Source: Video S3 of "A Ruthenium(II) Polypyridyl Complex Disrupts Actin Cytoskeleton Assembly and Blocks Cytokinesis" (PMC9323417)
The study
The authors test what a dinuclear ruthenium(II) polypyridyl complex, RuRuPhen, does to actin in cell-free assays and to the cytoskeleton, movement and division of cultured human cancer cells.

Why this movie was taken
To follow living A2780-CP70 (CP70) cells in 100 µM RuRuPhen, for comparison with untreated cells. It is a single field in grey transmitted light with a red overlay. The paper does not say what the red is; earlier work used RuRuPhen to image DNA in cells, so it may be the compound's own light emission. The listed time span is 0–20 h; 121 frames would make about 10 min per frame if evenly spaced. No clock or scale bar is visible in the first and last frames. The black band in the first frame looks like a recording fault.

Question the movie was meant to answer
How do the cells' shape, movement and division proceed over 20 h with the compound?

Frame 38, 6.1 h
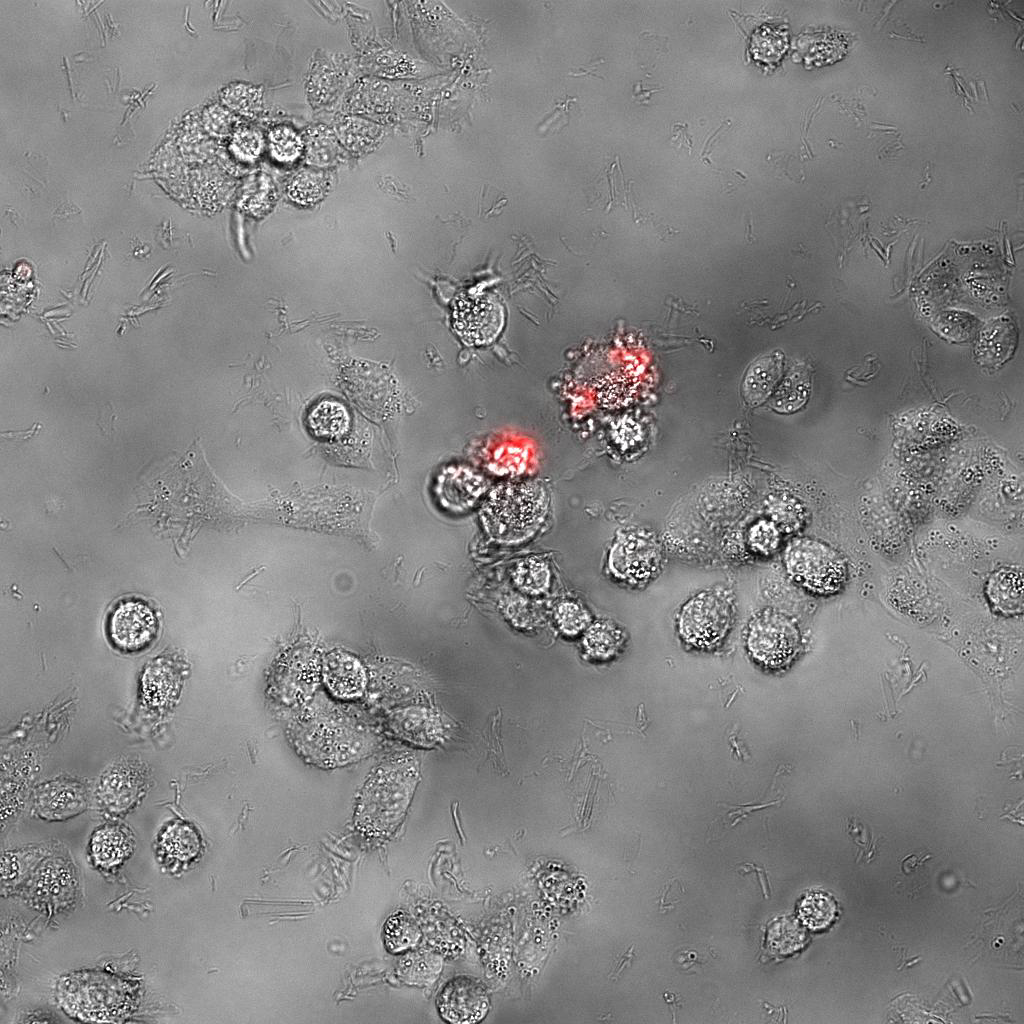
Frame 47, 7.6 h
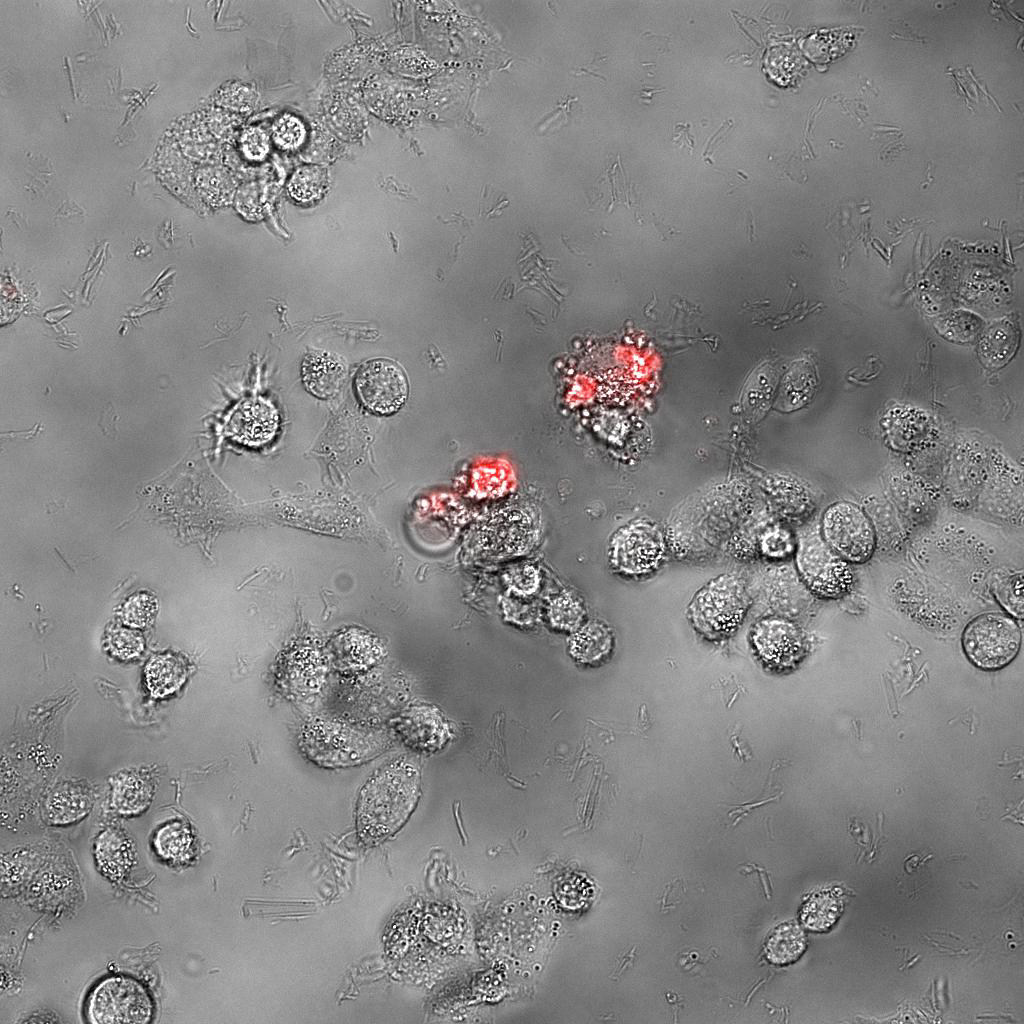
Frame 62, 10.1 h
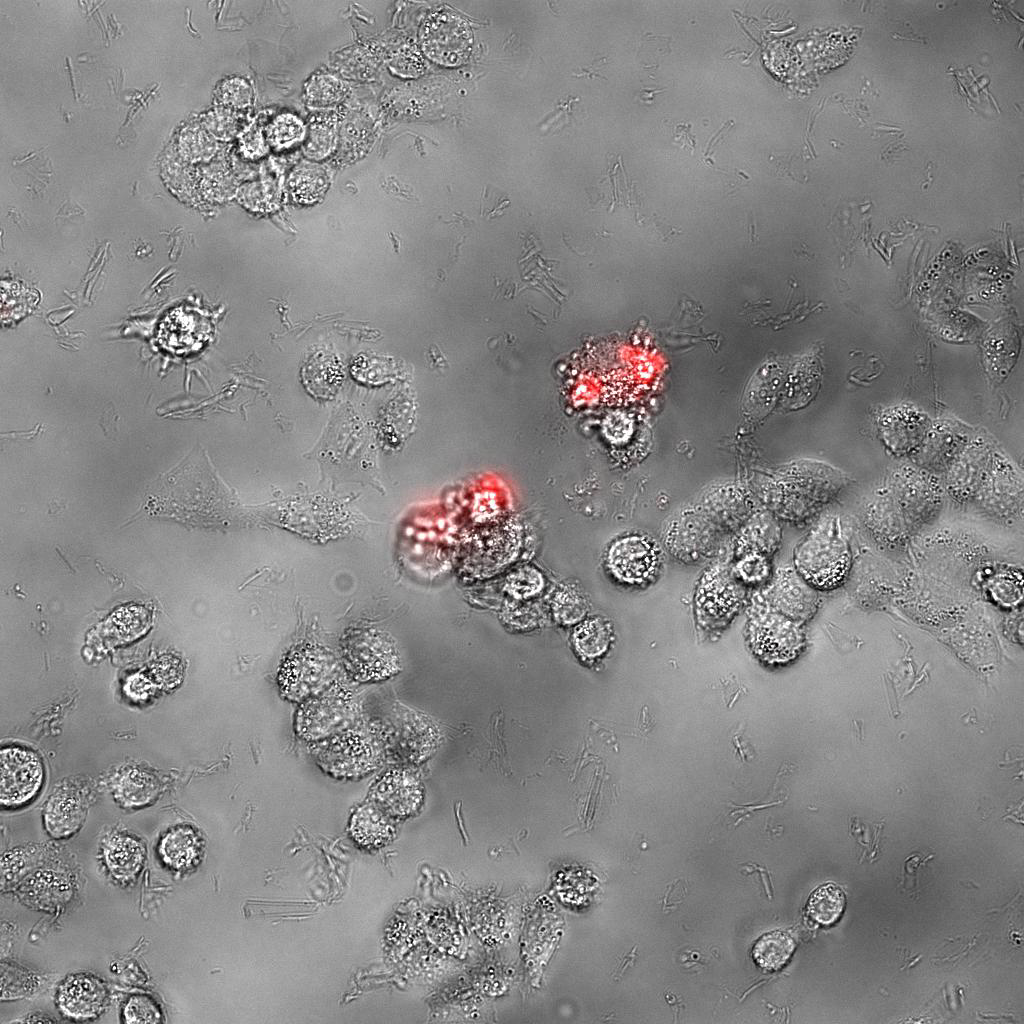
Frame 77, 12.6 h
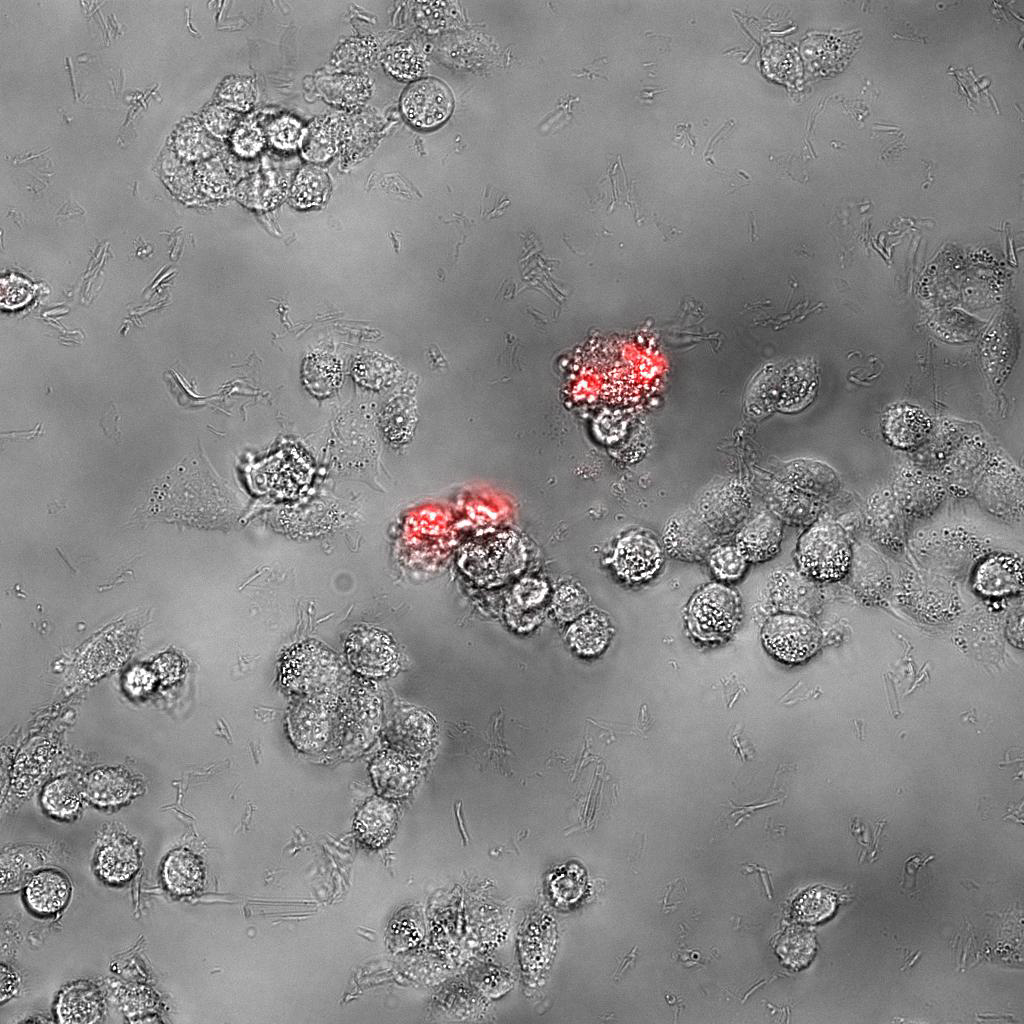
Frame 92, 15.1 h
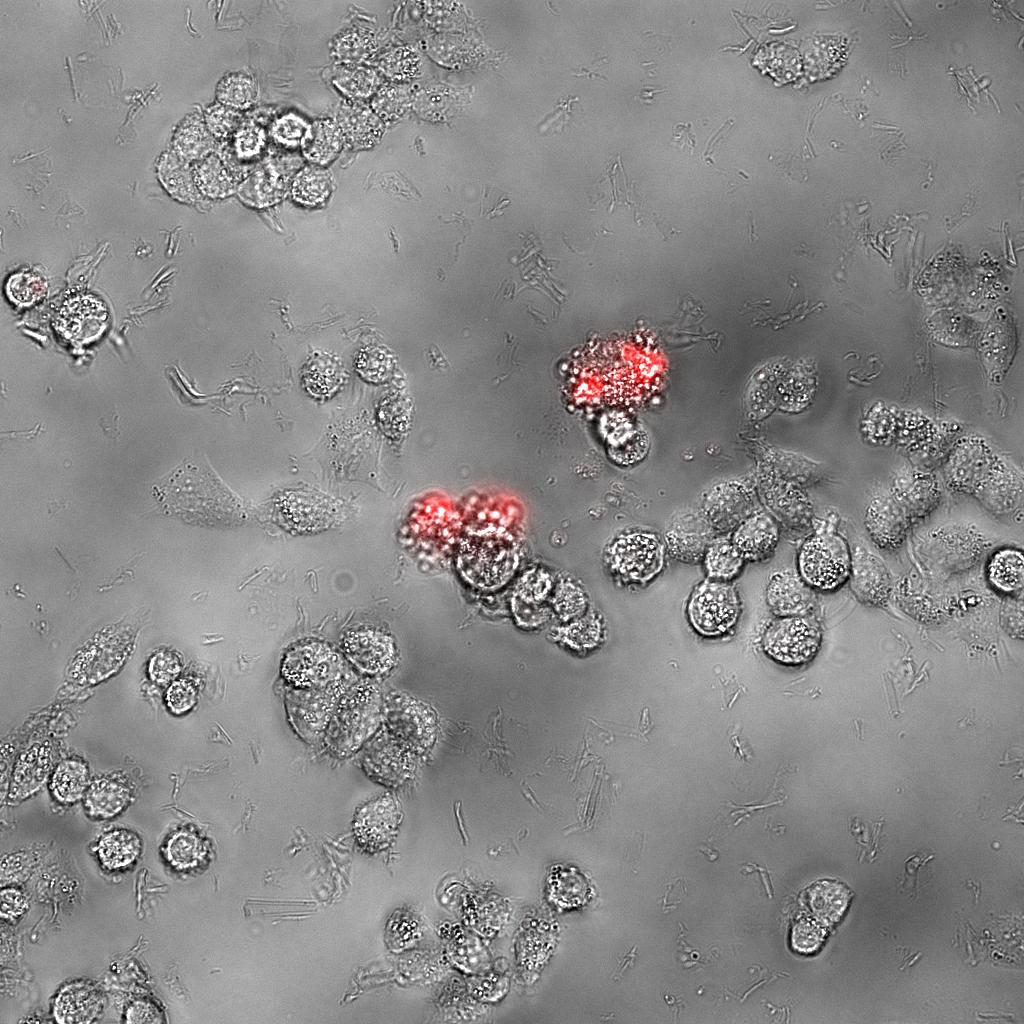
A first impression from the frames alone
Mitosis may be the step at which attachment is lost. Seen: the lower-right mother cell is spread before it divides near 6 h, but its daughters stay mostly round for about 14 h. The daughters below the central cluster and the bright pair on the upper-left cluster also stay round to the end. In contrast, a flat elongated left-hand cell stays spread from about 2 h to 20 h with no division seen. Known: adherent cells dismantle most adhesions at mitosis and normally respread within hours. Inference: the treatment may spare existing adhesions but block building new ones, which would explain how divisions add cells without adding area. Counterexamples exist: one pair born near 12.8 h flattens, and cells on top of a cluster lack substrate contact.

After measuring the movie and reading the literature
Drug-treated cells lose spread with or without dividing
Some daughters in the drug-treated dish do stay round for many hours, but in two treated movies 5 of 9 flat mothers gave at least one flat daughter within about an hour, and some cells with no visible division also rounded up, so division is not shown to be the special step at which grip is lost.

Missing first: scoring was by eye and unblinded, no adhesion marker was imaged, and a matched rate of rounding for dividing and non-dividing cells was not obtained.

The first reader proposed that treated cells keep their grip until they divide and then cannot rebuild it. All three named pairs do stay round, but only one suits the idea. The mother below the centre was already compact for about five hours (27). The bright upper-left pair lies on other cells (28). The lower-right mother was a narrow, blebbing spindle, and the total footprint shows no drop (36).

Truly flat mothers give a mixed answer. In the main movie, one at the right edge yields a flat daughter in ten minutes and a second that settles within two hours (39). One at left yields one flat daughter and one compact sister (38). A third, at the lower right edge, yields two daughters that stay compact to the end (39, 40); this speaks for the first reader and against my own earlier wording. So two of six daughters flatten within 20 minutes and three of six within two hours. In the second treated movie three of six flat mothers give a flat daughter by one hour. Together that is 5 of 9, against 0 of 9 for mothers already compact, and 9 of 10 for flat control mothers (40). The treated-control difference is not significant (p about 0.14); the mother-shape difference is (p about 0.03) but comes from hand-picked cells.

Division is also not needed. Of four traceable flat cells without a seen division, two rounded up, one thickened and one stayed flat (42, 43). The reader's own contrast cell was compact at the start and spread during the first two hours (29), so new spreading is possible under treatment. Untreated daughters on neighbours can stay round for hours too (26, 36).

The paper already plots the main effect: about half the treated cells are round at 1 h and about 59% at 20 h, against 28% falling to 11% in controls (20). Its text states that spreading is inhibited (13), and Fig 5a shows treated daughters staying compact for 90 minutes (19). That daughters normally retake the mother's footprint is known (37).

The best reading is general weakening of spreading, with mother shape as a possible modifier. A slower recovery after mitosis is likely; a special loss at mitosis is not shown, and not fully excluded. Frame 2 is largely a copy of frame 31 and should not serve as time zero (31).

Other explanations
1) Loss specific to mitosis (first reader): old adhesions spared, new ones blocked. FOR: 4 of 9 flat treated mothers without a flat daughter at 1 h versus 1 of 10 in control (p about 0.14); both daughters at the lower right edge compact to the end (39, 40). AGAINST: 5 of 9 do reattach; new outward spreading by non-dividing cells (29); rounding without seen division (42); 2 of 3 showcase pairs unsuitable. A matched rate of rounding per hour for dividing versus non-dividing cells was not obtained. About 15%.
2) Inherited footprint alone: daughters copy the mother. FOR: 5/9 versus 0/9. AGAINST: the 4 of 9 failures and split sisters. About 10% as sole cause.
3) No contact with the glass: fits the upper-left pair and control cells on neighbours (26, 28, 36); cannot explain the lower-right pair. About 5% overall.
4) Toxicity, rod-like debris or coating of these two dishes; rods are seen in main and other3 only (7, 9). About 5%.

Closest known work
PMC9323417 (opened): same movies; population rounding, spreading inhibition and late abscission; does not sort by division or mother shape. PMC7614879 (passages opened, 37): nearest for the biology; daughters normally retake the mother's footprint through retraction fibres and remaining adhesions, altered by oncogenic Ras or reduced adhesion; different cells, no actin drug. What is left as new is only the small, unblinded treated count (5/9 versus 0/9). Abstracts only: PMC10104879 and PMC10165398 (32), PMC9106588 (33), PMC4361883 and PMC8538513 (35).

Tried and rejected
My first version said daughters of flat mothers flatten within 10-20 min; in main only 2 of 6 do, so that claim is withdrawn. I also used other3 rows 0-1 type events as 'round mothers'; two (356,808 and 362,882) start too near mitosis to know the mother's shape and are excluded, as is (782,514) in main. Area masks were loose (31, 36), though the same mask follows a control pair from 14,300 px flat through 8,000 at metaphase to 18,500 respread. The ring detector finds the known metaphase (25) but also other round cells, so it was used only to find candidates. One run gave no output (22).

